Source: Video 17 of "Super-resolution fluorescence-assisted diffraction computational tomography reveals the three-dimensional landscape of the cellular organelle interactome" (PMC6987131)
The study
The authors combine optical diffraction tomography (ODT), which maps refractive index in 3D without labels, with structured illumination fluorescence microscopy, and use it to follow organelles in living cells for long periods.

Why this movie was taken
The authors noticed round vesicles that look darker than the cytosol, and named them dark-vacuole bodies. This movie belongs to the part that follows their life history. It is ODT only, with no fluorescent label. The cell is COS-7 (monkey kidney line), with no treatment mentioned. Grey level shows the refractive index difference (Δn, bar from -0.013 to 0.027): bright is optically dense, dark is lower index. In this paper's ODT images, worm-like tubes are mitochondria and the brightest vesicles are lipid droplets. A single panel opens on a wide view of the cell, and later frames show an enlarged region with a clock (apparently min:s, last reading 07:25) and a 1 µm scale bar. The listed timing implies about one volume every 5 s.

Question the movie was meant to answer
Where do dark-vacuole bodies come from, and how do they appear and change over time?

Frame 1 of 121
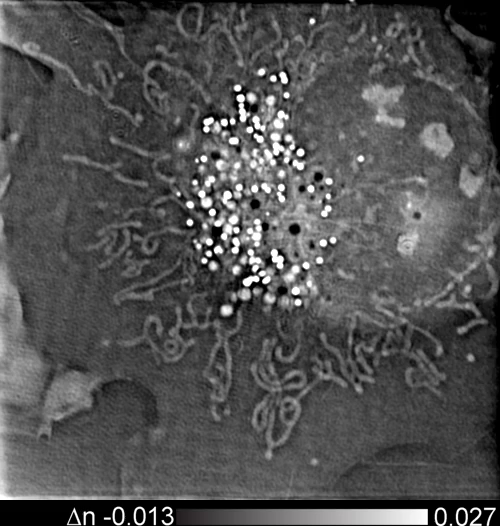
This COS-7 cell holds a low-index vacuole population within its crowded perinuclear organelle cluster, and the movie asks where those vacuoles come from. The contrast is refractive index, which mainly follows dry mass. Packed neutral lipid makes lipid droplets very bright, protein-rich mitochondria stand moderately above the cytosol, and a vesicle darker than cytosol must hold a dilute, watery lumen.

The cell looks spread and intact. Long, looped mitochondria extend outward, and lipid droplets crowd beside what is probably the nucleus, a smooth region containing dense, nucleolus-like bodies. About a dozen round dark bodies of differing size sit among the droplets and at the cluster's nuclear side. Several lie where faint fibres converge, possibly a microtubule-organizing centre, where endosomes and lysosomes gather in many cells. Dark fringes surround bright droplets, so the isolated, sharply round bodies are the safest to call vacuoles.

Their varied sizes could mean different stages of growth, but one frame cannot show that. They might arise by swelling of endosomes or lysosomes, by fusion of smaller vesicles, or by fluid uptake at the cell surface. Without a membrane marker, the evidence will be where each first appears, how fast it grows, and whether it merges or vanishes.

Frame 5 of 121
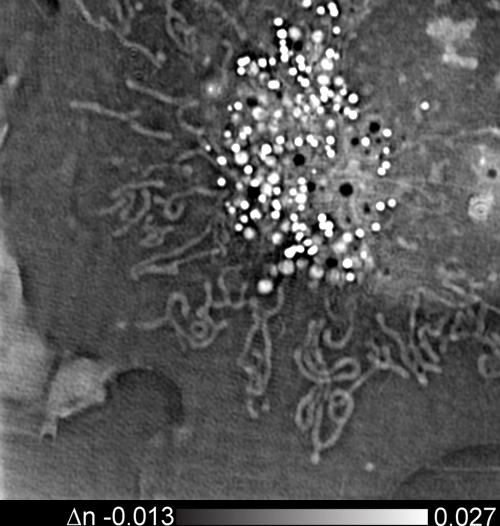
The vacuoles show no growth, fusion or movement over this interval. They look larger only because the view is magnifying. Vacuoles, lipid droplets, mitochondrial loops and the nucleolus-like bodies all enlarge by the same factor and keep their relative positions, and no dark body appears, merges or disappears.

Even the crowded lipid droplets keep the same arrangement. In living cells, small organelles usually jiggle or travel along microtubules within seconds, so the opening is probably one volume being enlarged. It therefore cannot show that the vacuoles are stable, and their growth should be measured only once the clock is running.

The view is closing in away from the nucleus, toward the peripheral cytoplasm and the dense, bulging material beside a curved low-index area, possibly a cell margin. That may be where a vacuole forms, which would make uptake at the cell surface worth testing, but nothing here shows it yet.

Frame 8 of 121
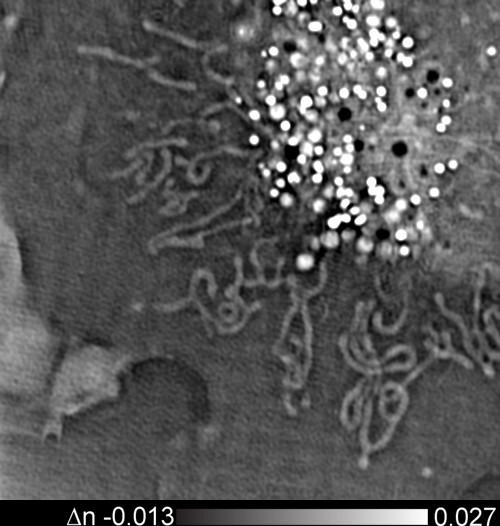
The cell's vacuoles, droplets and mitochondria still show no biological change. They all enlarge together, and the large vacuole at the fibre convergence keeps the same small dark neighbours. Even the loosely spaced lipid droplets hold their positions, which supports the earlier reading that one volume is being magnified and no living time is passing.

The peripheral cytoplasm beside the dense, bulging material and its small forked projection is becoming the focus, while the perinuclear vacuoles drift out of view. This suggests that the authors look for the vacuoles' origin far from the cluster where most of them sit. If so, vacuoles might form near the cell edge, for example when membrane ruffles close around medium (macropinocytosis), and later travel inward. Such a vesicle would start with a dilute lumen, fitting the low index. Swelling of a peripheral endosome would look similar, and the dense material could instead belong to a neighbouring cell. No vacuole is yet seen forming there.

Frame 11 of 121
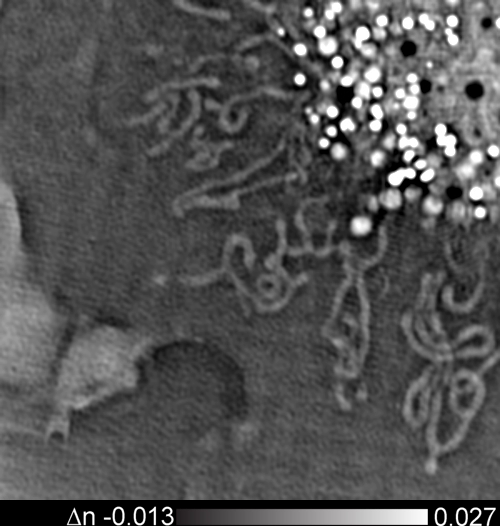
The cell again shows no biological change, so the movie still appears to be magnifying a single volume. The mitochondrial loops, the clustered lipid droplets and the sharply round perinuclear vacuoles keep the same shapes and spacing relative to one another.

The view is now closing on the dense bulge and its forked base, far from the droplet-rich center. The nearby cytoplasm contains few organelles and no sharply round dark body, so a vacuole appearing here later would be easy to recognize as new. The curved low-index zone beside the bulge is only slightly darker than the cytoplasm and has no closed outline, so it is unlikely to be one giant vacuole. It may be thinner cytoplasm, or a fringe beside thick material.

The bulge might be a thick membrane ruffle, whose packed actin and protein would raise its index. In other cells, ruffles can fold back and trap medium, but motion is needed to test that here.

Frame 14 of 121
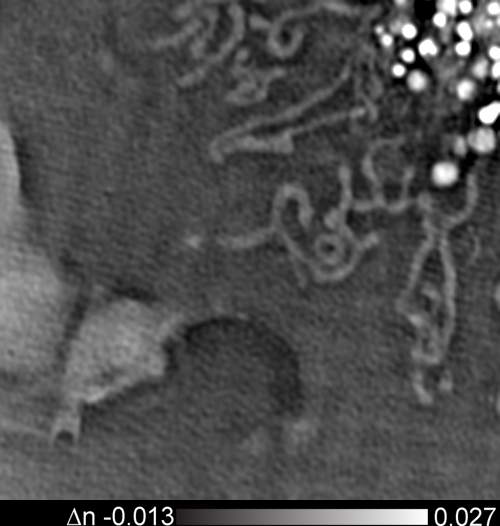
The cell still shows no biological change. Mitochondria, droplets and the dense bulge keep the same shapes and relative spacing while all enlarging about 1.25-fold, so this is still most likely one volume being magnified. The perinuclear vacuoles have mostly left view.

What the closer view adds is the starting anatomy of the periphery. The bulge sends a thin arm over the top of the curved low-index zone, and faint dense patches lie at the zone's far lower end. A dense, partly encircling border like this could be a curved membrane ruffle, which in other cells can close over medium, so that remains a guess to test alongside thin cytoplasm or an optical fringe. The zone stays open on its lower side, so it is not yet a vacuole.

The small ring-shaped mitochondrion nearby encloses a spot darker than cytosol, but its dense wall could produce that optically, so it should not be mistaken for a vacuole.

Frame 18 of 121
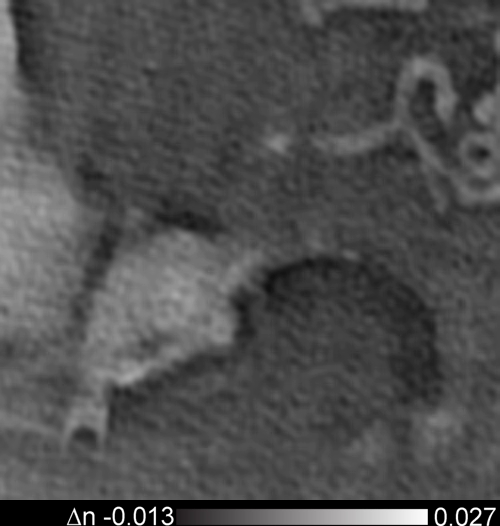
The cell shows no biological change here. The looped mitochondrion, its neighbouring ring, the dense bulge and the faint patches beyond the low-index zone all enlarge about 1.5-fold and keep their spacing, so this is still best read as one magnified volume.

The closer view clarifies the low-index zone. It is darkest just inside its curved border and fades to nearly cytosol-like grey toward the middle, whereas a vacuole full of dilute fluid should be dark throughout. That weakens the case for a vacuole and favours a step in thickness, such as a cell margin or the base of a curved ruffle. A fringe from the bulge alone fits poorly, because the dark band continues where it meets only ordinary cytoplasm. The small dark notch between the bulge's fork prongs is still open.

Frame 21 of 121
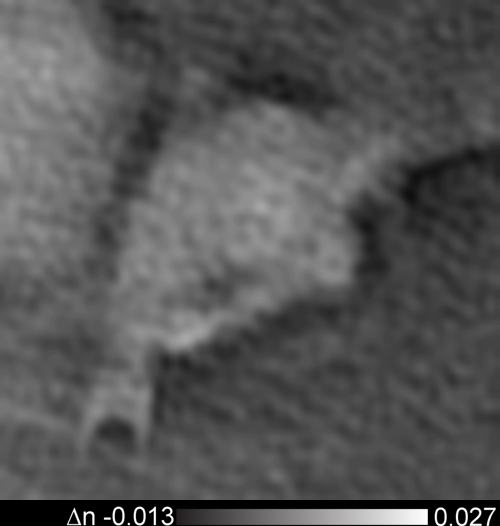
The cell still shows no biological change. The bulge, its arm and its forked base enlarge together about 1.6-fold, and even the fine grain inside the bulge persists from one frame to the next, which living, freshly imaged cytoplasm would not do. This is strong support for one magnified volume.

The bulge itself, rather than the open low-index zone, now looks like the site to watch. Its lower margin carries a narrow, denser ridge, possibly a membrane fold packed with actin and protein, though an edge effect could sharpen it. The patch just inside the ridge is only dimmer than the rest of the bulge, not clearly darker than cytosol, so it is not yet a vacuole. A low-index cleft separates the bulge from the larger dense mass beside it, so whether they are one cell or two remains unsettled. The notch between the fork prongs is dark but still open on its outer side.

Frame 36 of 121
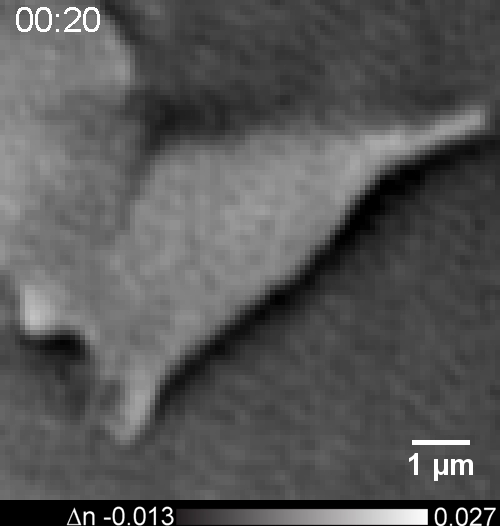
The cell margin is now remodelling in real time, and the speed shows that the bulge is a motile membrane fold rather than a fixed thick mass. At 00:05 a thin, faintly rimmed sheet arcs out about 1 µm beyond the bulge, with low-index space between the two. By 00:10 it runs from the forked base round to the arm, roughly 1.5 µm out in places. By 00:15 the sheet is gone, and one nearly straight, dense edge joins the arm to a spike at the base. Probably an actin-driven sheet spread, then folded back onto the bulge within about 5 s, gathering membrane and actin into a taut ridge; a sheet tilting through the imaged plane could look similar.

The space under the sheet goes with it, so this enclosure leaves no vacuole. The open notch in the fork has also been reshaped without leaving one. By 00:20 the fold has a dense knob overhanging a dark hollow there, perhaps a curling ruffle with medium beneath it. The hollow still opens outward, and the dark band along the dense edge is an elongated border, partly an optical fringe. Uptake by ruffle closure has become more plausible, but no closure is seen.

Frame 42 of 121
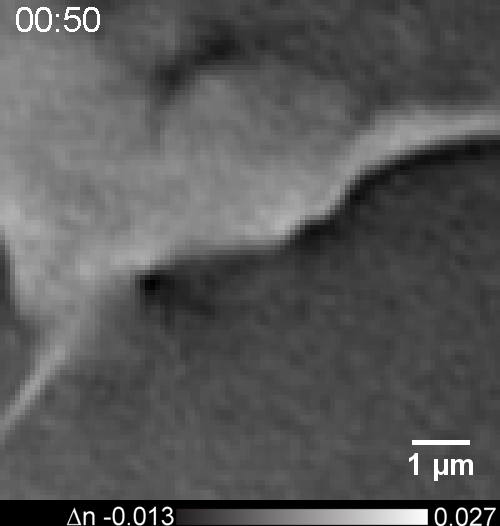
The ruffling margin makes two attempts at enclosing low-index space here, and neither leaves a vacuole. By 00:30 the hollow lies between two dense prongs, whose tips almost meet at 00:35. By 00:40 they have joined into one point and the space is nearly as dense as the fold. Probably the walls collapsed together or cytoplasm spread across the gap, squeezing out the fluid; movement out of the imaged plane could look similar.

Beside it, a thin, rimmed flap appears about 1 µm beyond the edge between 00:25 and 00:30. It narrows and thickens into a dense ridge that rejoins the margin by 00:45, as a ruffle folding back would. Such speed suits actin-driven ruffling, though a sheet tipping into the plane would need less growth.

The joined prongs then thin into a straight spike as the fold withdraws, probably a retraction fibre. The small dark spot left beneath the margin is still open, so it is not yet a vacuole.

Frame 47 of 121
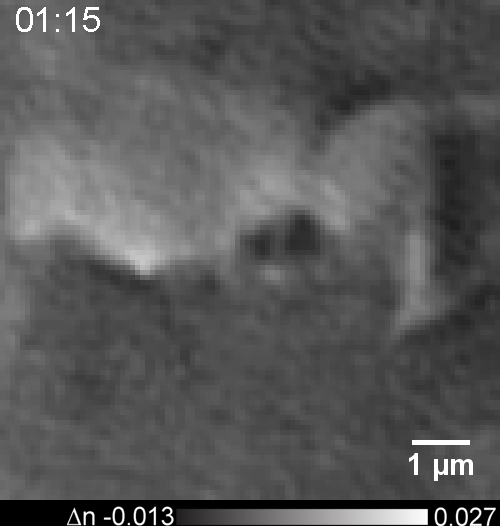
The ruffling margin now arcs over low-index space and keeps part of it, which makes the cell surface a strong candidate for where dark-vacuole bodies begin. At 00:55 a thin flap arcs out around the dark spot left open at 00:50. By 01:00 it has a denser rim and spans a pocket more than 3 µm long between itself and the old edge.

The pocket then shrinks to a slit about 2 µm long at 01:05 and to about 1 µm at 01:10, and by 01:15 it appears as two dark, roundish bodies, each about 0.5 µm across. Probably an actin-driven ruffle folded back toward the margin, as in macropinocytosis, with much of the fluid escaping. Only a small dense spot and pale grey border the bodies on their outer side, so they are probably lobes of one pocket that is not yet closed.

Nearby, another dense ridge appears at 01:10 and lengthens, so ruffling continues. The straight spike fades by 01:00, so it was short-lived.

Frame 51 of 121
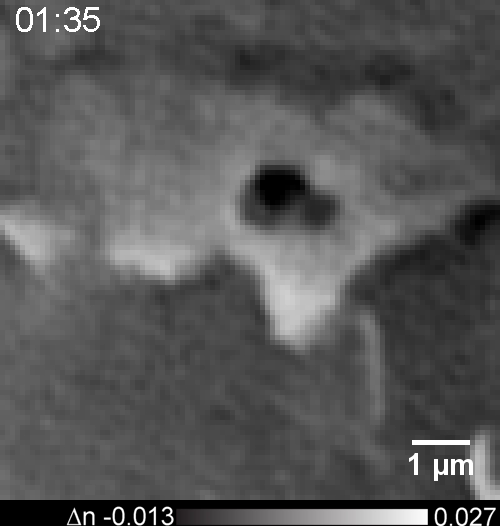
The ruffling margin now closes cytoplasm right around the low-index pocket, the clearest step so far from surface fold to vacuole. From 01:15 to 01:20 the two dark bodies become one rounded space while a dense knob thickens on its outer side. By 01:25 the neighbouring ridge has broadened and swung toward that knob, and by 01:30 the two have joined into a dense, pointed projection that shuts the remaining gap. Two actin-driven folds probably collided here; in macrophages most macropinosomes form by such collisions of adjacent ruffles (PMC8355319).

The pocket is already enlarging, its cross-section rising from about 0.7 µm² at 01:30 to 1.0 µm² at 01:35, when it is about 1.5 µm long with a very dark core and a dimmer side lobe. It is probably rounding up and holding a deeper column of dilute fluid in this plane, although the dense walls could exaggerate the contrast. Membrane sealing itself is not resolved.

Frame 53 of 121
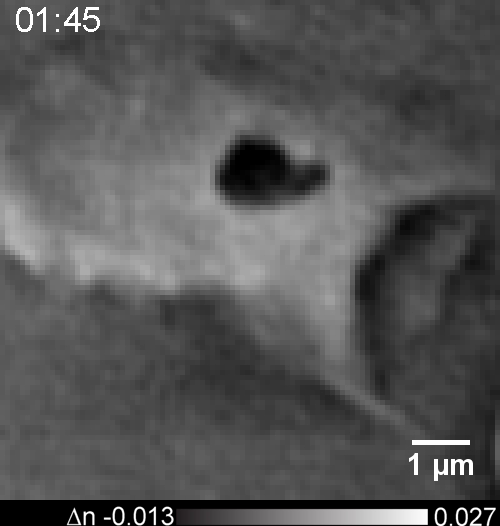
The new vacuole is now separating from the surface fold that formed it and sinking into the cytoplasm, as a freshly closed macropinosome would. Between 01:35 and 01:45 it shifts about 0.5 µm inward while the nearby margin holds or spreads slightly outward, so a broad band of cytoplasm, over 1 µm wide in places, now lies between them.

The dense projection that closed the gap flattens into a wider, less dense triangular sheet by 01:40, then narrows to a straight fibre by 01:45. The ruffle's packed actin is probably disassembling or spreading out once closure is done.

The vacuole also enlarges quickly, from about 1.5 to 1.9 µm long and by roughly 40% in cross-section within 10 s, while its dim lower part and side lobe darken to nearly match its core. This supports one connected, fluid-filled compartment. The change could be lobes merging, water entering, or the vacuole settling into the imaged plane. The remaining side arm shows that it has not yet rounded up. The dark curved bay beside the sheet is still open margin.

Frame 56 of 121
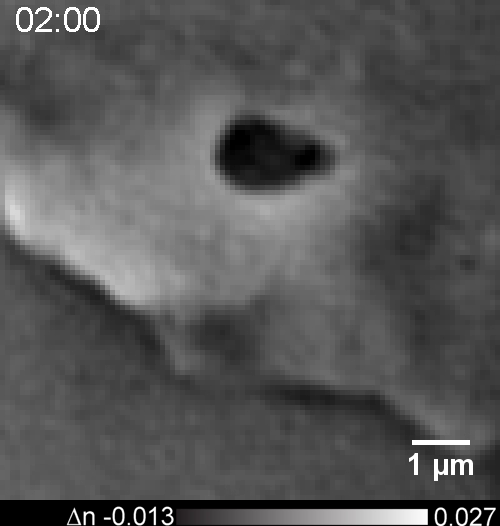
The new vacuole is smoothing its shape while the cell edge spreads past it, so it becomes more deeply buried. Its side arm first swells and darkens into a small bud (01:50-01:55). By 02:00 the notch between bud and core has filled with low-index lumen, leaving an egg-shaped body about 2 µm long. This supports one connected compartment relaxing as the actin around it probably loosens, although two touching vesicles merging is still possible.

The vacuole moves only about 0.3 µm inward, slower than before. Meanwhile a thin sheet extends over 1 µm beyond the old margin, and cytoplasm-like grey replaces most of the open bay, leaving no sharp vacuole. A lamella probably spread across both places. A faint low-index patch beside a small new spike is not yet a vacuole.

The lumen looks darker than the presumed medium outside, so trapped medium alone may not explain its depth; optical undershoot beside dense cytoplasm probably contributes.

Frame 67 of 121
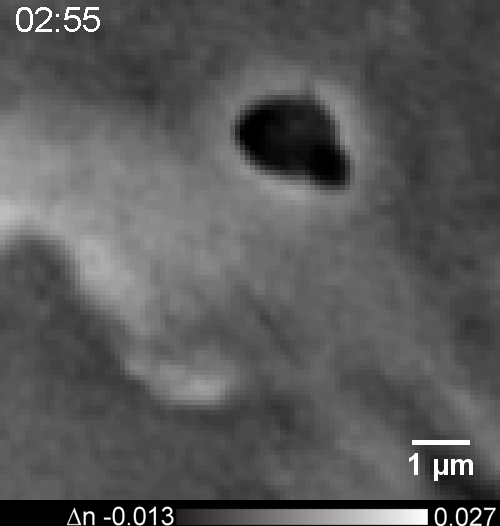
The new vacuole persists as a separate compartment for almost another minute while the margin keeps ruffling, and only the earlier closure has left a lasting body. It drifts about 0.5 µm further, much slower than just after closure. It also enlarges again until about 02:35, its cross-section rising by about a fifth to 2.0 µm² and its length to about 2.2 µm, then levels off. That could be water entry, relaxing membrane or a shift in the imaged plane. Its pointed lobe swings toward the margin between 02:20 and 02:35 and persists, so simple relaxation does not explain its whole shape; membrane tethers or uneven cytoskeletal forces may hold it.

At the edge, two straight ribs joined by a thin rim frame a low-index space at 02:10. Cytoplasm-like grey mostly fills it by 02:20, and the small dark remnant fades by 02:35. A dense flap that curls out beyond the edge at 02:40-02:45 merges with the margin by 02:55, again leaving no clear vacuole. Ruffling alone is therefore not enough; probably the fold must seal before its fluid escapes.

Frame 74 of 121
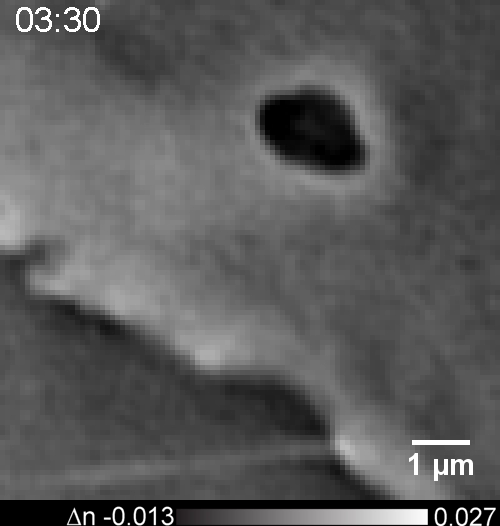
The new vacuole finally loses its pointed lobe while the margin beside it retracts, so its survival no longer depends on the fold that made it. The lobe is distinct until 03:00, then blunts, leaving a smoother egg by 03:30 with a cross-section about a tenth smaller. That fits membrane tension rounding a fluid-filled compartment as local restraint weakens; slight fluid loss or a small change in the imaged plane could also contribute. It moves about 0.4 µm further inward, perhaps carried by the inward flow of peripheral actin.

Between 03:05 and 03:15, the thin sheet spread beside the ruffle gives way to a concave, sharply bounded edge. A straight fibre several micrometres long now runs outward from its corner, probably a retraction fibre still attached to the substrate, which favours real withdrawal over a focus change. The bay stays open.

Further along the edge, a small flap pushes out from 03:25 and overhangs a low-index notch by 03:30, but nothing has closed there.

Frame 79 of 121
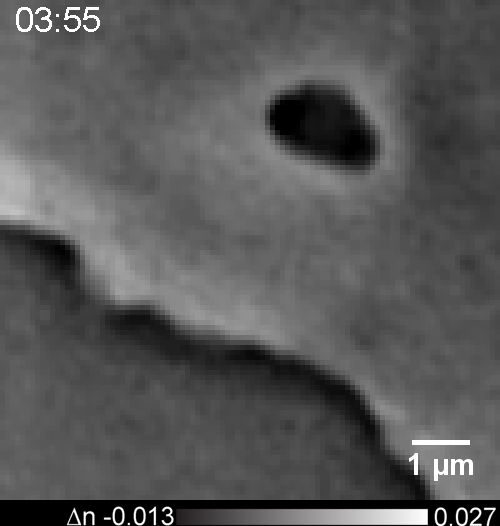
The margin withdraws and smooths without making another vacuole, while the first one persists as a separate compartment. At 03:35 the fold sharpens into a dense point and the bay beside it deepens. By 03:40 only a dark slit remains, with a faint rim along its outer side; it shrinks to a small dark spot at 03:45, and the edge is smooth by 03:50. The small flap's notch further along also goes by 03:40. Either its walls came together and expelled the fluid, or the fold retracted.

The straight fibre is gone at 03:40, just as its corner begins moving back, as if a retraction fibre had let go or been pulled in, although leaving the imaged plane would look similar. By 03:55 much of the edge has withdrawn roughly 0.4-0.7 µm.

The vacuole shifts only about 0.2 µm and keeps its egg shape and 2 µm length. The cytoplasm between it and the edge therefore narrows, so its greater depth is not fixed, and it is not simply being towed by the margin.

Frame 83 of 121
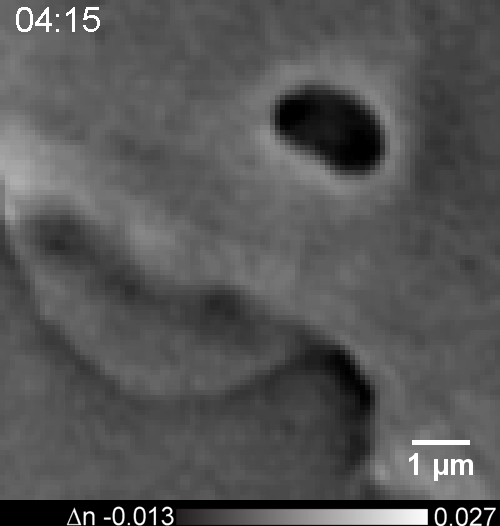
The cell switches from withdrawal to protrusion, sending out a thin sheet, probably a lamellipodium driven by actin assembly. The edge first smooths slightly. At 04:05 a faint arc appears nearly 1 µm beyond it, and by 04:15 a continuous rim lies about 1.5 µm out, spanning about 5 µm. After that sudden appearance the rim advances somewhat under 0.1 µm/s, within the range of fast lamellipodia in other cells, although a sheet dropping into the imaged plane could explain its abrupt start.

Low-index patches remain along the old edge beneath the new sheet. They are much paler than the vacuole and have no closed outline, so they are probably thin cytoplasm or fluid under an overhang. Further along, a small dense fold appears at 04:10 beside a deepening notch, which stays open.

The vacuole moves only about 0.1 µm, and its outline becomes a smoother oval, still about 2 µm long. The new sheet buries it deeper again without changing its size, as expected for a sealed compartment.

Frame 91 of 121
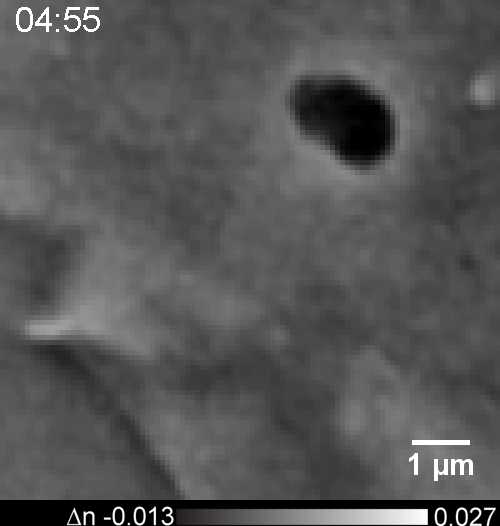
The margin runs through another full ruffle cycle without making a second vacuole. The thin sheet spreads to about 2 µm beyond the old edge at 04:20, but its rim is gone by 04:25, when a dense ridge starts to form near the old edge; by 04:30 the ridge is straight and several micrometres long. A loss of about 2 µm within 5 s is probably the sheet folding back or collapsing, with its actin and membrane packed together; tilting out of the imaged plane could look similar.

At the former notch, dense material closes around a dark spot at 04:30-04:35. The spot pales by 04:40 and is gone by 04:50, another failed enclosure. The ridge then disperses as fresh flaps spread, and by 04:55 a new edge lies micrometres further out, beneath a dense, spike-tipped fold.

The vacuole moves only about 0.3 µm inward and stays about 2 µm long. One end becomes pointed again at 04:30-04:40, beside a small dense spot, before blunting. Smoothing is therefore not steady, and this compartment probably still yields to local cytoskeletal forces.

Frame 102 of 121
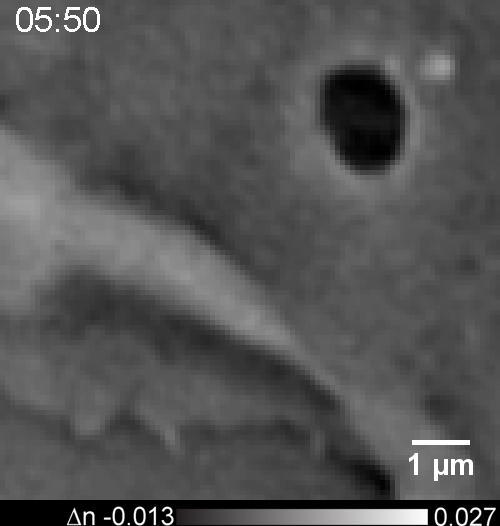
The margin folds up again and leaves no second vacuole, while the first stays separate and becomes rounder. At 05:05 a cleft about 3 µm long opens between two dense bands. Its core darkens by 05:15, but it shortens to a slit by 05:25-05:30 and is gone from its place by 05:40, probably as its walls came together and expelled the fluid; movement out of the imaged plane could look similar.

Meanwhile a thin sheet spreads outward until about 05:25, then pulls back roughly 1 µm, leaving a ragged, spiked edge. Behind it a broad band condenses between 05:40 and 05:50 into a dense ridge over 6 µm long, probably an actin-rich ruffle. Its dark borders are open and partly optical fringe.

The vacuole loses its pointed end, turns its long axis and shifts about 0.3 µm, now roughly 1.4 by 1.9 µm. Its cross-section rises by about 15% between 05:00 and 05:40, from rounding up, some fluid entry or a shift in the imaged plane. A dense granule, perhaps a lipid droplet or lysosome, moves along its inner side to within about 0.3 µm, but neither docking nor fusion is seen.

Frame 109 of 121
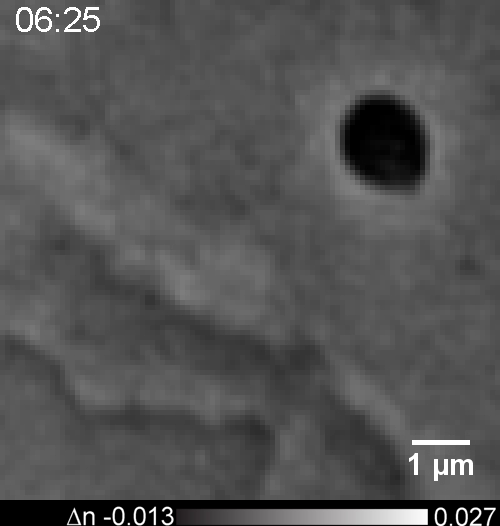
The vacuole is pulled out of shape and then rounds up, as a sealed compartment under membrane tension would. A pointed lower end appears at 06:05. By 06:15 the vacuole is angular, with a second corner on its left flank, where a small, faint low-index spot had lain at 06:00-06:10. That could be a tiny vesicle or tubule fusing, or just cytoskeletal pulling. The corners then relax, leaving it nearly round at 06:25, about 1.5 by 1.7 µm, with a cross-section about a tenth smaller than at 06:10. It shifts about 0.5 µm roughly along the margin, nearly all of it between 06:15 and 06:25 and much faster than its earlier drift, so something has begun to push or release it.

The dense granule moves away and leaves view by 06:20, weakening the idea that it was docking.

Meanwhile the long ridge broadens and dims, probably as its actin disassembles or the fold flattens. A dark spot partly walled in beneath it at 06:05 becomes an open slit by 06:15 and mostly pales by 06:25, another failed enclosure.

